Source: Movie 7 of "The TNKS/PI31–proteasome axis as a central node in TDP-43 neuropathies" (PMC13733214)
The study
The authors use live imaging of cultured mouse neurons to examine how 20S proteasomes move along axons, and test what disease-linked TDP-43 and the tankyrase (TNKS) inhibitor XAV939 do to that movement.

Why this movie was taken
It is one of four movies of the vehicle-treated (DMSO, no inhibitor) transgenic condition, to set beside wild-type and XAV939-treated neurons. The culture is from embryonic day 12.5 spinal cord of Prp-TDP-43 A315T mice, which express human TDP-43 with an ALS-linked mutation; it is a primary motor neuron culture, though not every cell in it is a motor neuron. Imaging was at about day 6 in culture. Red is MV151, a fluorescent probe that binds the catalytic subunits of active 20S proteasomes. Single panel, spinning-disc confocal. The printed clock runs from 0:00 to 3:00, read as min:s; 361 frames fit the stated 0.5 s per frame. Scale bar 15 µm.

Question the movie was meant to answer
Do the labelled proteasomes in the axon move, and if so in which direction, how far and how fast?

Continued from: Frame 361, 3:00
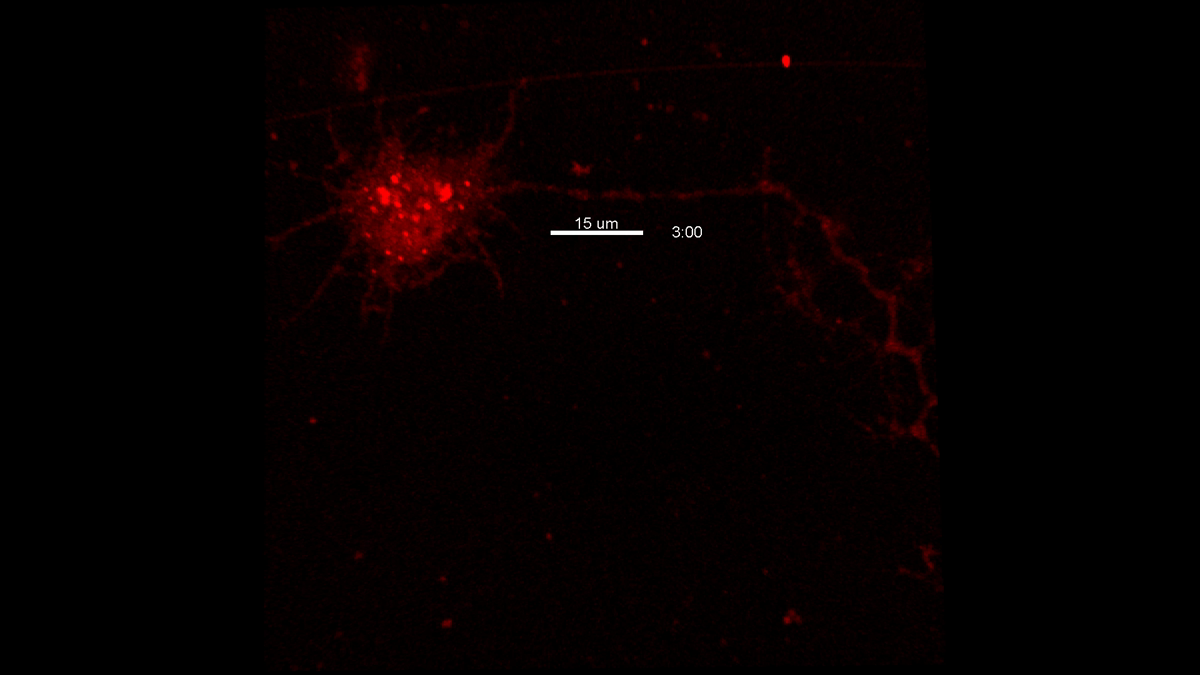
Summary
In this TDP-43 A315T spinal cord neuron, probably a motor neuron, MV151 reports active 20S proteasomes in a diffuse pool throughout the soma and axon and in many somatic puncta. Work in other neurons suggests that motors and slow drift supply the axon. Here, the axon's swellings, the side-process spots and the two large somatic clusters keep their places from 0:00 to 3:00, so most detectable proteasomes look anchored, paused or spread through the cytoplasm. One dim spot inside the distal axon is the exception: it creeps nearly 4 µm toward the soma between about 1:07 and 1:37, then stops. Soma and axon both fade by about a quarter, so there is no sign of net transfer between them; bleaching is likely, but a small change of focus or slow loss of label could add to it.

What moves conspicuously lies outside the axon. At least two loose bodies, one over 2 µm and one just over 1 µm across, wander through the distal field from 0:16 to 3:00, in and out of focus. The larger hovers over a fine branch at 1:32–2:04 and over the shaft at 2:20–2:24 and 2:30–2:51, then crosses from one side of it to the other. A body on the neighbouring neurite jumps sideways at 0:04–0:05, 1:27–1:28 and 1:38–1:39.

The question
The movie answers this partly. The only movement I would assign to the axon's own proteasomes is the slow spot: toward the soma, nearly 4 µm, about 0.12 µm/s, with a pause before and after. It is only about a fifth brighter than the shaft, so a moving bulge of axoplasm remains possible. No fast run appears along the shaft at any time, although dim or single particles could hide in the continuous signal. The bright body over the axon at 2:30–2:51 is not a candidate, because it jitters as much across the shaft as along it and then leaves on both sides. Two other movies show what clearer traffic looks like: in one wild-type neuron, discrete particles run at up to about 1.5 µm/s, and in another untreated mutant neuron a bright particle creeps some 8 µm toward the soma over three minutes. Slow retrograde creep therefore appears in two mutant cells, but so few cells cannot show an effect of mutant TDP-43 or predict the response to XAV939.

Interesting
1. The slow spot travels about a tenth as fast as a typical motor run. It may be proteasomes on a slowly hauled organelle, a stop-and-start dynein cargo, or a small axonal bulge. I am confident that it moves and unsure what it is. A cytoplasmic filler beside MV151, lysosome or autophagosome labels, and dynein inhibition would separate these.

2. The larger loose body jitters at close to the rate expected for free diffusion of a sphere of its size, yet stays within 1 to 2 µm for many seconds at two places, over a fine branch and over the shaft. It may stick weakly to the cell surface, or simply be crowded there. I lean toward debris. A membrane dye, bead controls and medium exchange would help.

3. The neighbouring neurite's body switches between two rests about 1 µm apart, on the neurite at 0:00 and 1:35 and to one side at 0:27, 2:20 and 3:00. I am sure of the switching, but unsure of its identity. The line beneath it does not fade while the neuron does, so it may not be a living neurite. Membrane and microtubule labels would test this.

